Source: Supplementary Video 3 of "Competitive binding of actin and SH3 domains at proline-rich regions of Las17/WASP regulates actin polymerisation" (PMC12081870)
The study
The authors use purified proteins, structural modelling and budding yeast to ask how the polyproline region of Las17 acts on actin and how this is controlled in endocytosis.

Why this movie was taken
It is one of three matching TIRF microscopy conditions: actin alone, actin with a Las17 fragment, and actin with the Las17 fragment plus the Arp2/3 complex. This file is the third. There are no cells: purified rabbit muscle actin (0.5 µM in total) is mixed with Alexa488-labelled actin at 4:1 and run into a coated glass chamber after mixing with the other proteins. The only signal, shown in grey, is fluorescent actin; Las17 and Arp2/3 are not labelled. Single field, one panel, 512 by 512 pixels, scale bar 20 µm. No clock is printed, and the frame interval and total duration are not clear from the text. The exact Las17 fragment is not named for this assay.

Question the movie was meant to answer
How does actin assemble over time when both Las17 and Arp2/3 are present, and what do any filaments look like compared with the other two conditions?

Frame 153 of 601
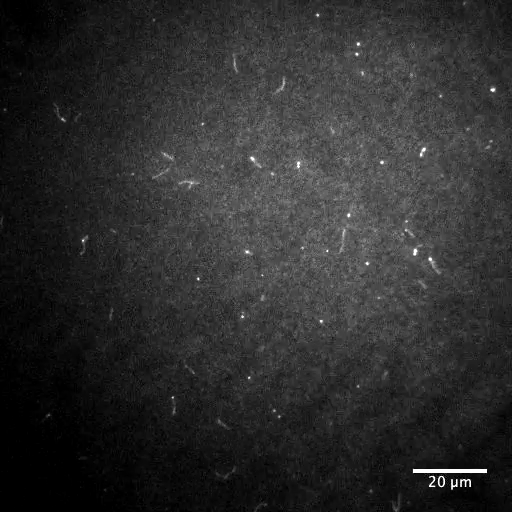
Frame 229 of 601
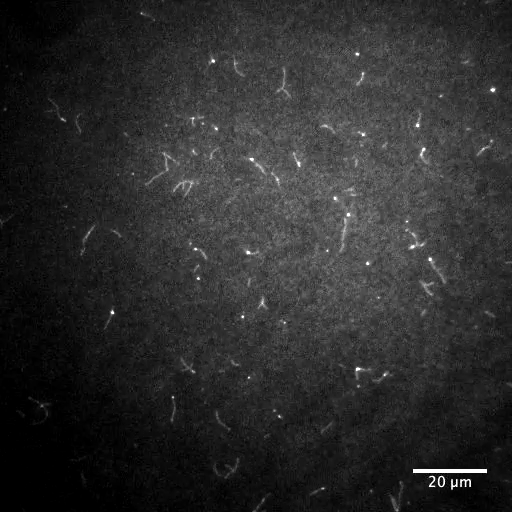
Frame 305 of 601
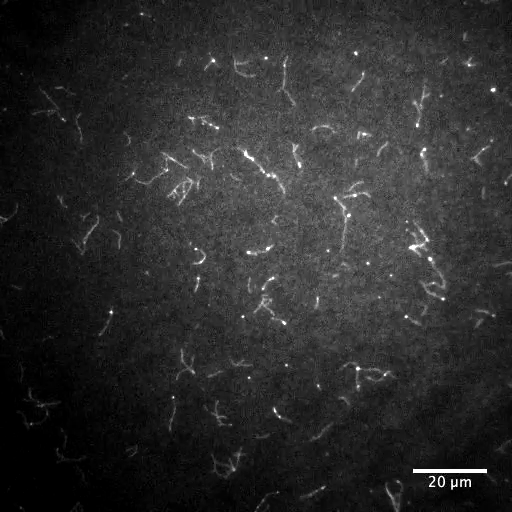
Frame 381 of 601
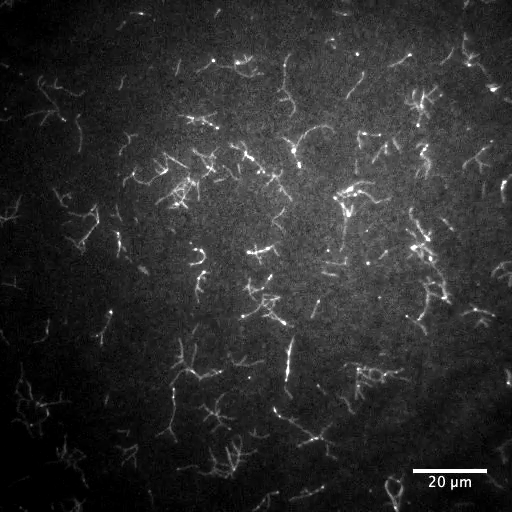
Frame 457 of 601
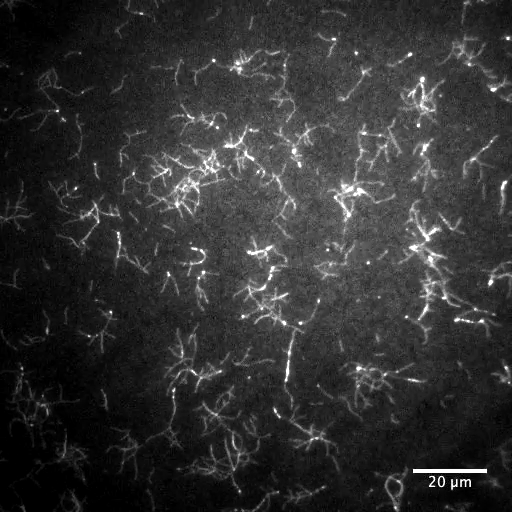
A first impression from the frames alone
Filament tips seem to stop elongating once they carry or meet a bright actin spot. Seen: the hooked filament lengthens from about 206 until a spot marks its far end near 258, then keeps nearly the same outline while neighbours grow. The short horizontal filament gains a second spot by about 275-292 and then stays near 6-7 µm to 457, adding only side arms. The central rod grew steadily until it reached a spot that was already present (about 223-229), and no clear extension beyond the spot by that same filament is seen. Filaments with a spot at one end keep growing from the other. Inference: a spot could block barbed ends like a cap, for example an actin-Las17 cluster or an aggregate, so that later polymer must come from side branches. The notes treat spots as seeds, anchors or meeting points, not as stops. Only about three cases, picked by eye, support this.

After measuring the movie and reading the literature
Actin tips slow but do not simply stop
Of four actin filament tips followed up to a bright spot, two were seen beyond it and two had met another filament there, so the spots are not shown to be stops, although some growth slowed afterwards.

The first reader proposed that actin tips stop elongating at bright spots, as if capped. The decisive test, every tip-spot contact against spot-free tips in all three movies, was not run. I have four hand-picked contacts: the reader's three and one more. On these the meetings are real, but a permanent stop is not shown: two of four tips are seen beyond the spot, and in the other two the spot forms where the tip meets a second filament.

The central rod is the cleanest, because its spot was there first. The tip draws level by about frame 240 and protrudes beyond by 269-285, before meeting a filament from above. A narrow line beside the spot shows a continuous diagonal, about 0.18 px/frame before and 0.12 after (interpolated by hand). A wider line had suggested a stall, but it merged spot and tip.

The hook's spot appears at about 255, where its tip meets a wobbling short filament present since about 205. Its outline then hardly changes, yet a brighter front runs back along it at 0.146 px/frame, against 0.174 for free growth. I infer that the second filament is growing along the first; polarity is untested. The outward front, which may be the hook's own tip, managed only 0.05 for about 80 frames. That counts for the reader. The outline later extended at 0.114.

The horizontal filament meets another filament at about 289, and a bright particle appears at 291-293. An arm later lengthens from that end, but whether it is a continuation or a branch is unresolved.

The fourth tip cuts both ways. It pauses for about 65 frames well short of any spot, resumes, reaches an old spot and appears on its far side. But the part beyond then stays short for about 90-120 frames and is longer only by 541.

So growth after contact was slower in three of four. Temporary slowing by the spot, hindrance by the other filament, or ordinary pausing could each explain that, and nothing here separates them. Bright spots also occur with actin alone, so they need not contain Las17, but neither control gave a clean collision.

The paper's TIRF figures, Fig. 6 and Supplementary Fig. 4, show stills, rates and counts, and I found no text on stopping. Barbed-end stalling by WASP-family WH2 domains is already known (PMC5753033). Seen: contact, overlap, passage and some slowing. Untested: capping, spot contents and polarity. Nothing new is established.

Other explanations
(a) Spot as a lasting barbed-end cap (actin-Las17 cluster or aggregate): about 5%. For: quiet outlines and slower growth after contact in 3 of 4. Against: 2 of 4 tips are seen beyond the spot.
(b) Temporary slowing by the spot or by the filament met: about 12%. For: the same 3 of 4. Against: tiny sample; a tip also paused with no spot.
(c) Spot-independent pausing, surface sticking or a tip leaving the TIRF field: about 13% as the main cause, and likely as a contributor. For: the extra arm paused about 65 frames spot-free, then moved on. Only 1 such pause was documented, so its frequency is unknown. Against: does not explain the hook's brightening.
(d) Seed-like spots sit at an end that never grows (pointed end): plausible for the hook's origin and the actin-alone filament; polarity untested. Not an account of growing tips that meet spots.
(e) Measurement artefact: for the rod, a wide line merged spot and tip and mimicked a stall (a check against).

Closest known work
Nearest opened: PMC5753033. Clustered WASP-family proteins accelerate elongation, and WH2 domains not loaded with actin transiently bind barbed ends, preventing growth and tethering the network. Same: a known way a WASP-family cluster could stall a tip. Different: WAVE1 on surfaces, with controls; here Las17 is unlabelled. Left as new: nothing established.
Abstract openings only, not opened: PMC4375888 (side-binding proteins and a non-elongating pointed-end state); PMC2443286 (methylcellulose bundling of actin); PMC11117073 (IQGAP1 pauses elongation); PMC5026357 (Las17 nucleation motifs).
PMC12081870 (source, opened): see above.

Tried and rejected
Wide-line edge fit suggested the rod stalls (0.147 to 0.029); rejected because the line included the spot, and a narrow line shows continued growth. Threshold fits for the rod and the horizontal arm failed in a check: rod rates are hand-interpolated and the arm is read by eye. The a check fit for the extra arm (271-351) stayed on its pause position, so the picture was used. No exact duplicate frames were seen in the windows tested, only codec periodicity. Not run: census of all contacts, spot-free rates at the same frames, control-movie rates, a fitted rate for the extra arm beyond its spot. Not possible here: labelled Las17 or Arp2/3.

